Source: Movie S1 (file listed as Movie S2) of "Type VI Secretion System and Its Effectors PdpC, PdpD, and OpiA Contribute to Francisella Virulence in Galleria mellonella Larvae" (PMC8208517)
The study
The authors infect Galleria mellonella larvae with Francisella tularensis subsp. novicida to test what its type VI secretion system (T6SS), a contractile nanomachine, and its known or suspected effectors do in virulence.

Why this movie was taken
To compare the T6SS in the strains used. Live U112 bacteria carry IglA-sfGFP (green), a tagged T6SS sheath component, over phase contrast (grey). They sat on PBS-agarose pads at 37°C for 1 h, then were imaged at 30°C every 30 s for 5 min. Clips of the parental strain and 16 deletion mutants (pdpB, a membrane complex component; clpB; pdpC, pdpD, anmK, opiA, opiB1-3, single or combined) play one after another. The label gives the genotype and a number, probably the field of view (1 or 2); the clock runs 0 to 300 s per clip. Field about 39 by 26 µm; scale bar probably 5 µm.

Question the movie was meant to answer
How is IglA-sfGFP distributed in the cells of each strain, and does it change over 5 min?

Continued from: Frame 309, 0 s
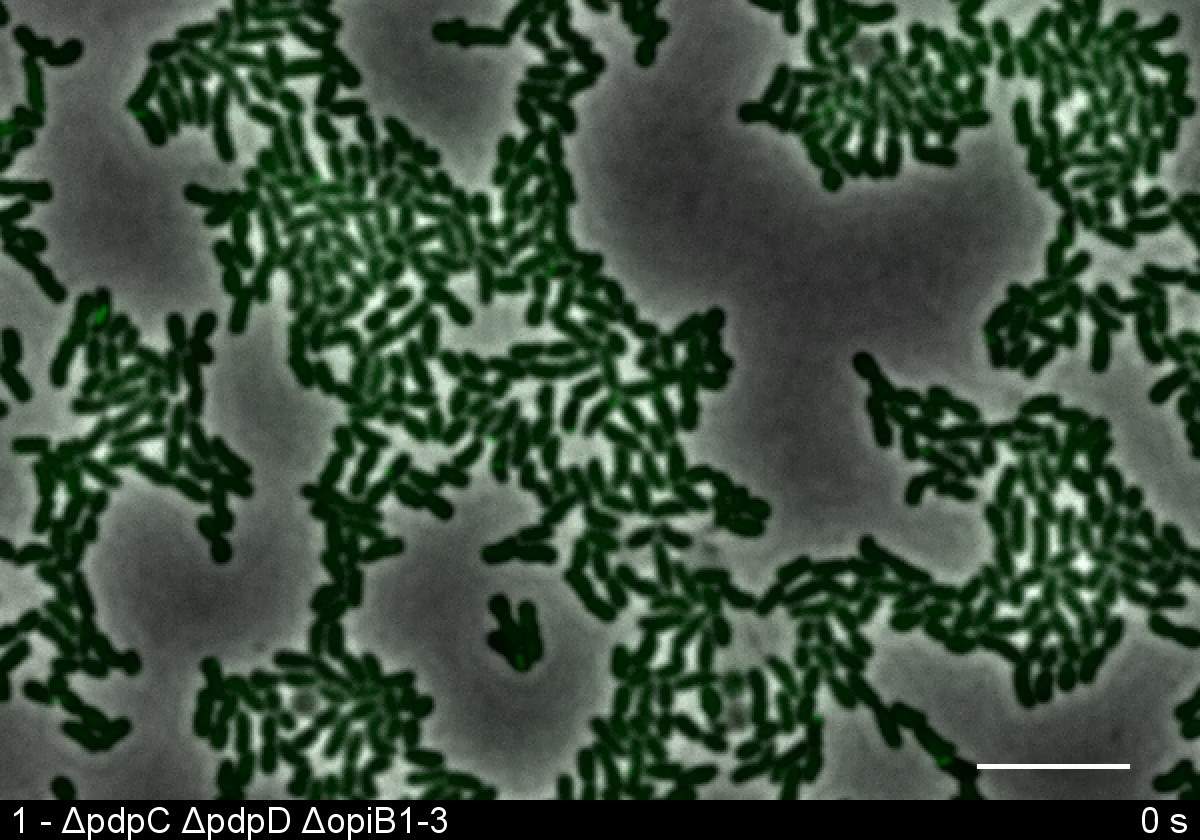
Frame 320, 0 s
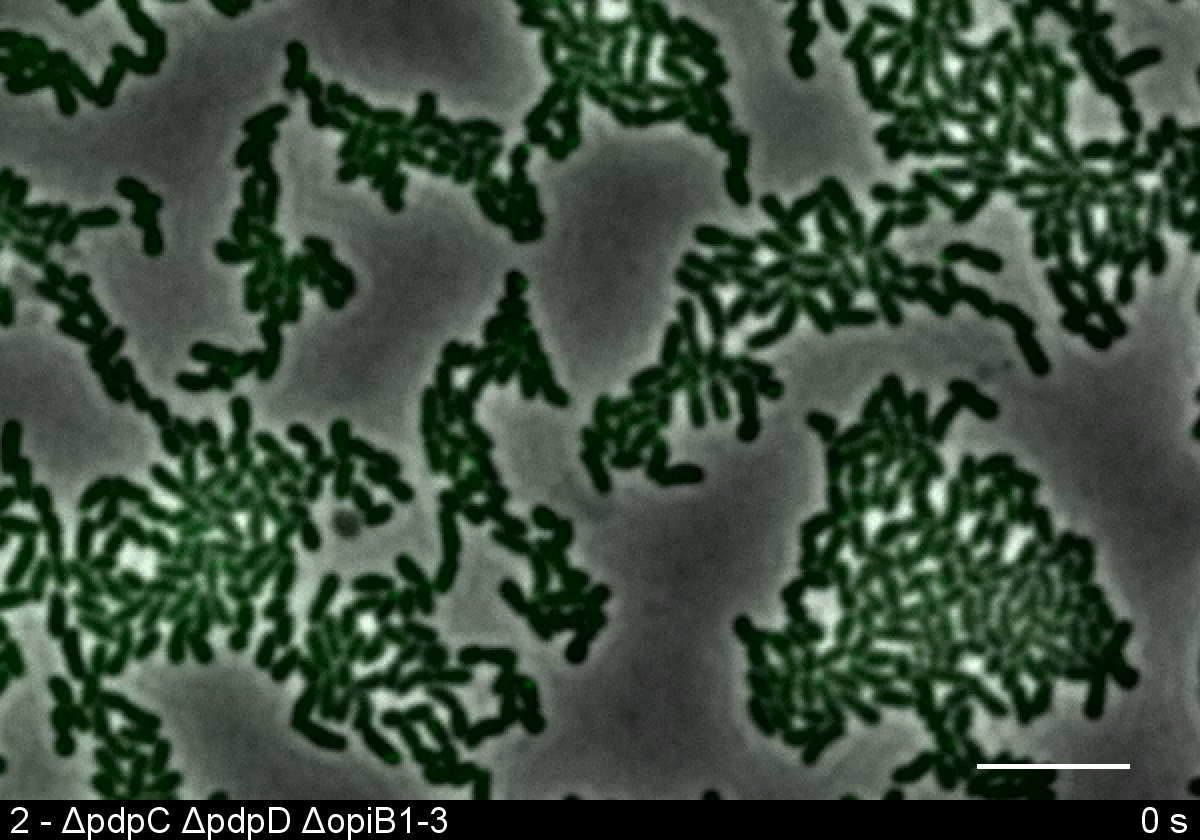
Cells lacking PdpC, PdpD and all three OpiB proteins still dismantle sheaths and probably build new ones, so this combination is not needed for the cycle either. In the first field, the elongated IglA-sfGFP structure at the cluster's edge was reduced to a small spot by 60 s and was no longer distinct by 120 s. The polar focus in the isolated group was compact at 60 s, dimmer at 120 s and almost gone by 180 s. This fading over a minute or more is far slower than contraction, so it probably shows the spent sheath being taken apart, which fits the ClpB that these cells retain. Meanwhile a cell within the large cluster gained a small focus by about 180 to 210 s, and one at a chain junction gained a fainter signal.

The second field, now on view, keeps nearly all IglA diffuse, with a few small foci, including one at the edge of a lower cluster. Low, variable initiation remains plausible; turnover here is untested.

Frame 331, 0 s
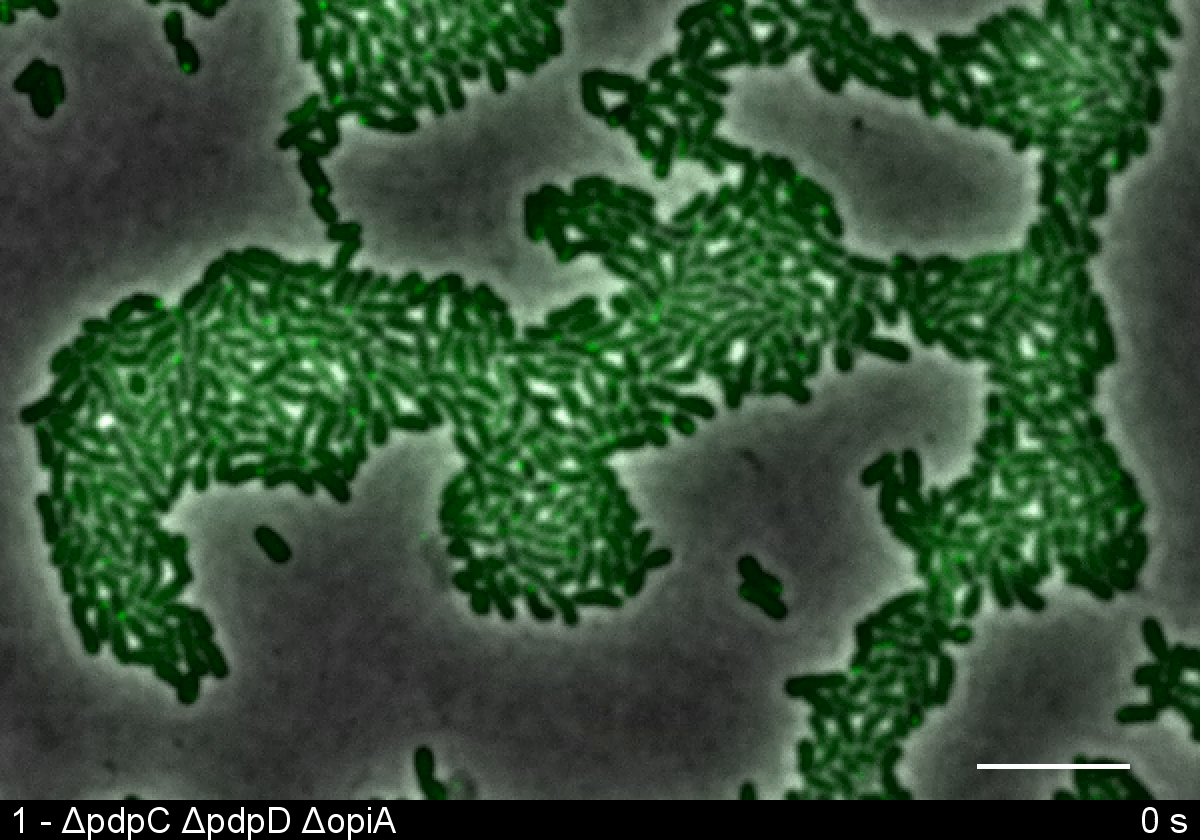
Cells lacking PdpC, PdpD and all three OpiB proteins also build sheaths in this second field, which settles the assembly step I had called only probable. The cell at the free tip of a wedge-shaped group had diffuse IglA-sfGFP until 120 s and a faint signal at its end at 150 s. That signal was a clear polar focus at 210 s and a rod reaching into the cell by 270 to 300 s. Such steady lengthening from one pole over about two minutes is what polymerisation from a single site would predict, and this sheath had not yet shortened when the clip ended. Meanwhile, the focus at the lower cluster's edge dimmed by 60 s and was no longer distinct by 120 s, probably a spent sheath being dismantled.

The ΔpdpC ΔpdpD ΔopiA cells now on view are tightly packed, yet many small foci stand out from the soluble IglA, including a polar one in a small separate group. Assembly can therefore probably start without this trio, and crowding need not hide foci. Faint remains beside the rounded cluster still carry some IglA signal, probably from lysed cells. Turnover is untested.

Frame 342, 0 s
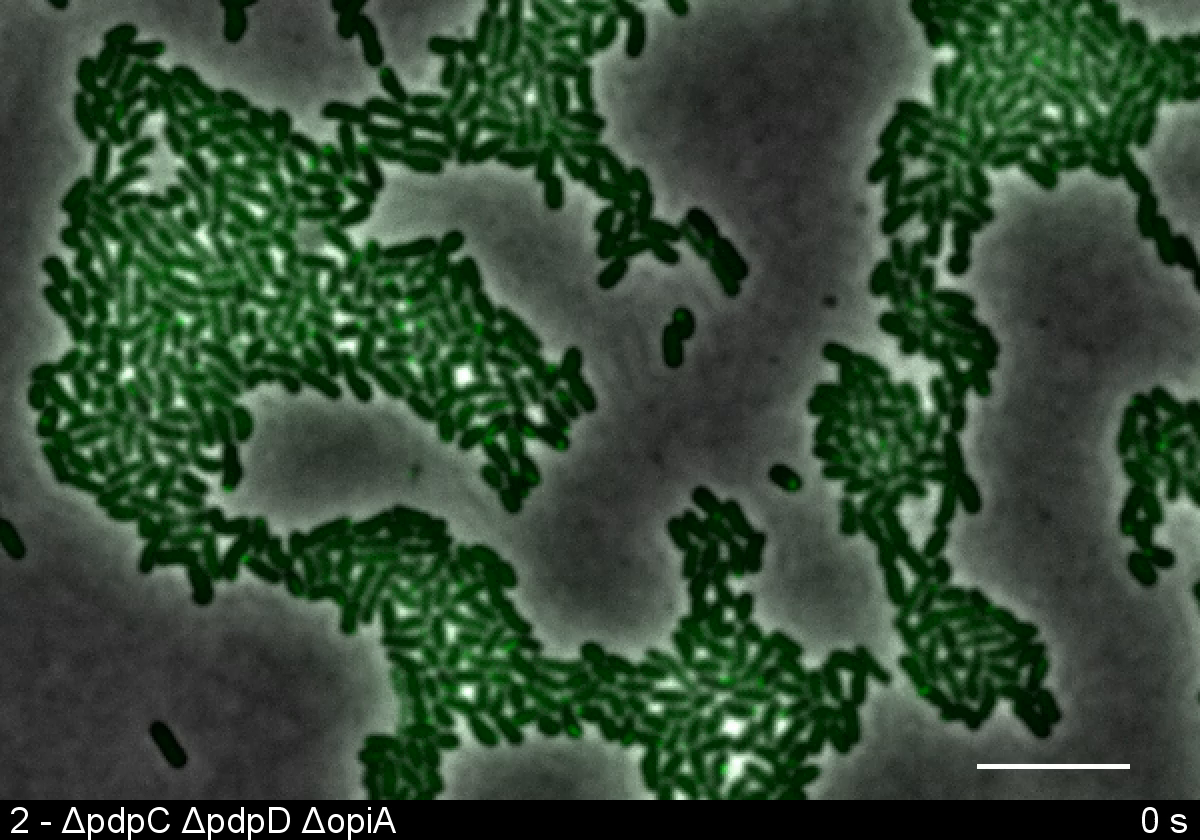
Cells lacking PdpC, PdpD and OpiA still build and dismantle sheaths, so this trio is not needed for the cycle either. In the first field, a cell at the lower edge of the central cluster shows both steps: it had only diffuse IglA-sfGFP until 60 s, a faint spot at 120 s and a bright focus at 180 and 210 s that had dwindled by 270 s, probably through contraction and then disassembly. A cell at the tip of a small side branch gained a focus by 180 s that was still there at 270 s. Another focus, deep in the packed cells, lasted to about 180 s before fading, while one nearby was lost by 60 s. Foci therefore last for different times even in neighbours, partly because they were at different stages when imaging began. From other work, F. novicida sheaths contract as soon as they are fully assembled and then take 2 to 3 min to dismantle [PMC5481754], so the differences more likely reflect growth and dismantling than waiting to fire.

The second field, now on view, also keeps most IglA soluble, with scattered foci, including polar ones in an isolated short cell and in one cell of an isolated pair. Assembly can therefore probably start without close-packed neighbours; turnover here is untested.

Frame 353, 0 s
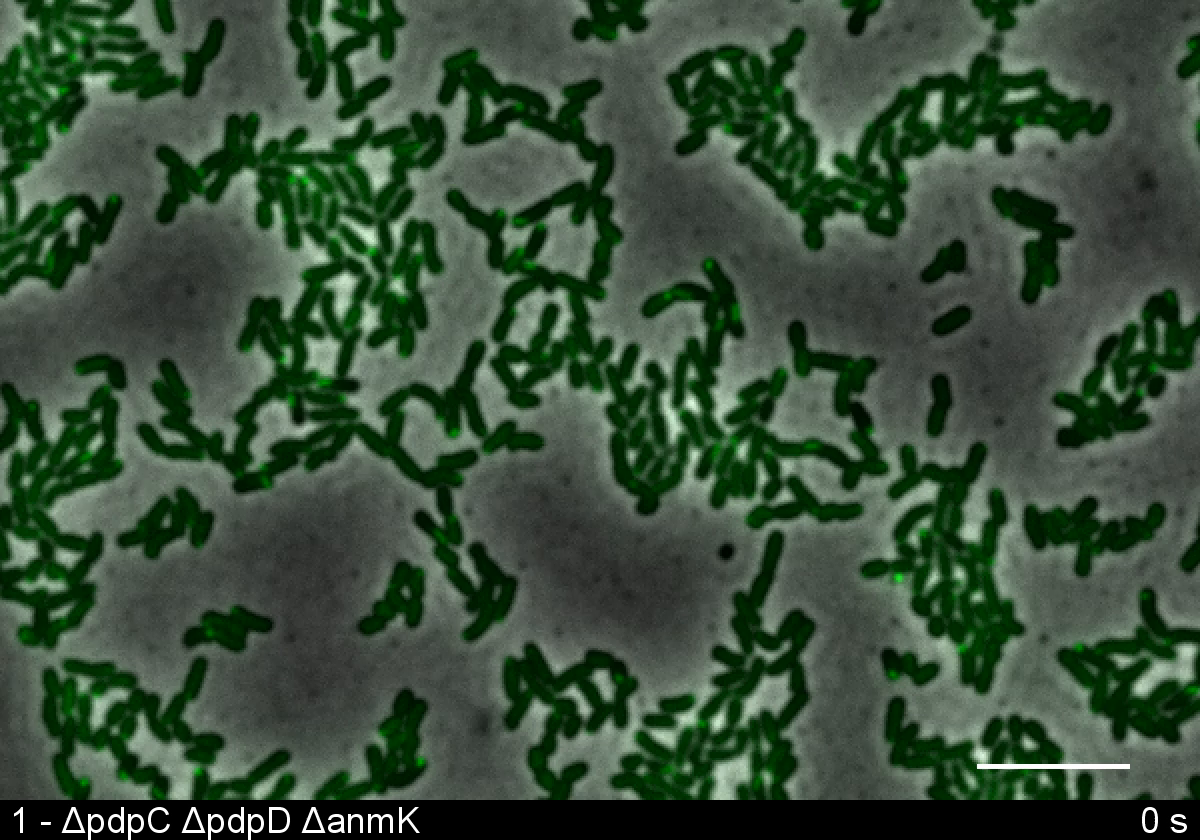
Cells lacking PdpC, PdpD and OpiA cycle their sheaths even when isolated, so neither building nor dismantling one requires packed neighbours. The polar IglA-sfGFP focus in the isolated short cell dimmed by 60 s, was faint at 120 s and was gone by 150 s. That slow fading again suggests a spent sheath being taken apart rather than the contraction itself. In the isolated pair, the upper cell lost its focus while the lower one gained a focus at its free pole by 150 s that was still there at 210 s. With only two cells this could be coincidence, and it is not evidence that one responds to the other. A focus at the edge of the oval cluster also disappeared by 120 s.

The ΔpdpC ΔpdpD ΔanmK cells now on view form loose chains and keep most IglA soluble, yet many small foci suggest that assembly can start without this trio. The brightest spot lies against a cell tip at a cluster's edge and could be a polar sheath or one released by lysis. Turnover is untested.

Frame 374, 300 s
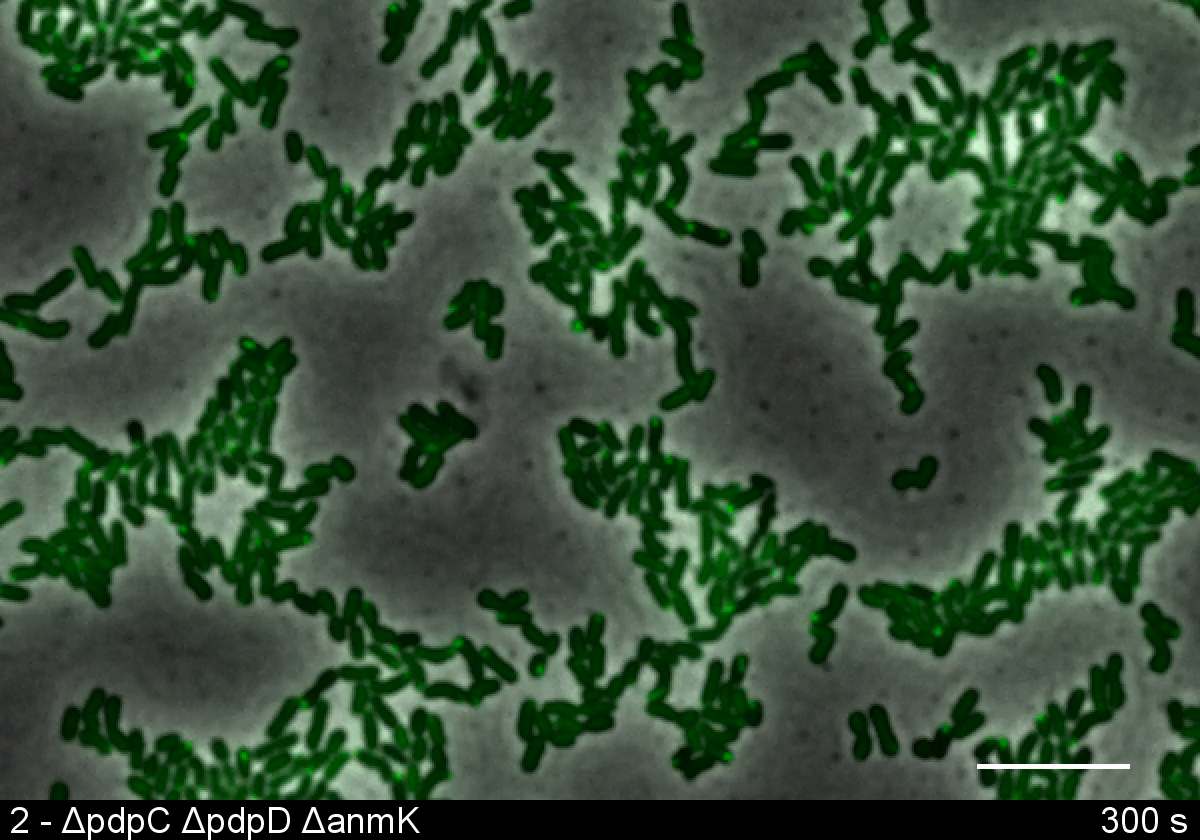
Cells lacking PdpC, PdpD and AnmK still build and dismantle sheaths, so this trio is not needed for the cycle either. In the first field, a small separate group with mostly diffuse IglA-sfGFP gained bright spots by 120 s, which had dimmed by 210 s and were faint but still visible at 300 s, probably as spent sheaths were slowly taken apart. A focus at a chain junction was lost by 120 s. The bright spot against a cell tip lasted throughout, so it could still be a long-lived sheath or one left by lysis. In the second field, a polar focus in a small group faded after 90 s. A cell at a cluster's edge gained signal by 210 s that was elongated at 240 s and had become a bright, compact focus by 270 s, probably through contraction. An earlier study found about 30% fewer assemblies in this triple mutant [PMC5481754]; nothing visible here shows a loss of that size.

Across all 17 strains, only ΔpdpB and ΔclpB clearly break the cycle, at assembly and recycling respectively. The effector mutants thus keep a dynamic sheath, so virulence defects in them would probably reflect missing effector activity, though IglA dynamics do not measure secretion.

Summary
*Francisella novicida* keeps most of its sheath protein soluble, and a few cells at a time polymerise it into a sheath. From other work, the sheath grows from a membrane-anchored baseplate, usually at a pole, contracts as soon as it is complete, and is dismantled with ClpB over 2 to 3 min [PMC5481754]. All times are within each clip. Parental cells ran this cycle: an evenly glowing cell held an IglA-sfGFP rod by 120 s, which was shorter and brighter by 240 s, while foci elsewhere vanished. ΔpdpB cells kept IglA diffuse through 300 s. ΔclpB cells kept nearly all their foci to 300 s and added a few: one cell grew a rod from its pole between 60 and 180 s, shortened it by 210 s and then held it. The effector mutants, single and combined, gained and lost foci: in ΔpdpC, a long rod halved in length and brightened by 120 s and was gone by 300 s. The contraction stroke itself fell between the 30 s samples, but its result, a shorter and brighter sheath, is visible.

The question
IglA-sfGFP is mostly diffuse with scattered foci or rods that change within 5 min in the parental and all effector-mutant strains. It is diffuse without convincing sheaths in ΔpdpB, apart from faint drifting specks, and held in many stable foci in ΔclpB. The movie answers this clearly for these three patterns. About half or more of the foci at 0 s had faded by 300 s in strains such as ΔpdpD, ΔanmK and ΔopiA, against about one in twenty in ΔclpB. It answers only partly whether effector mutants differ in assembly frequency or lifetime, because crowding and display brightness vary between clips. The number of changing sites per field followed no consistent genotype: strains lacking both PdpC and PdpD ranged from under 10 to over 160. The movie does not show secretion, or activity inside a host.

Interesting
First, cells sometimes darkened as a sheath formed. In the parental pair, the rest of the cytoplasm dimmed by about 60% while the cell's total signal stayed about constant, so one sheath can take up most soluble IglA and may limit cells to one at a time. I am fairly sure of the redistribution, less of the limit; changing IglA/IglB dose would test it.

Second, the ΔclpB cells separate firing from recycling: sheaths still extended and shortened, but did not disappear. Not every ΔclpB focus need be a spent sheath, as other work saw static foci without both ClpB and PdpB [PMC5481754]. Imaging a double mutant alongside would show what share are aggregates.

Third, ΔpdpD cells showed more changing sites than ΔpdpC or parental cells, but ΔanmK, ΔopiA and ΔpdpC ΔpdpD ΔopiA cells did too, the ΔpdpD ΔanmK ΔopiA ΔopiB1-3 strain did not, and earlier work found ΔpdpD dynamics normal [PMC5481754]. Growth state, density or display therefore seem likelier causes than PdpD. I have low confidence in any genotype effect; blinded counts in replicate, density-matched cultures would decide.

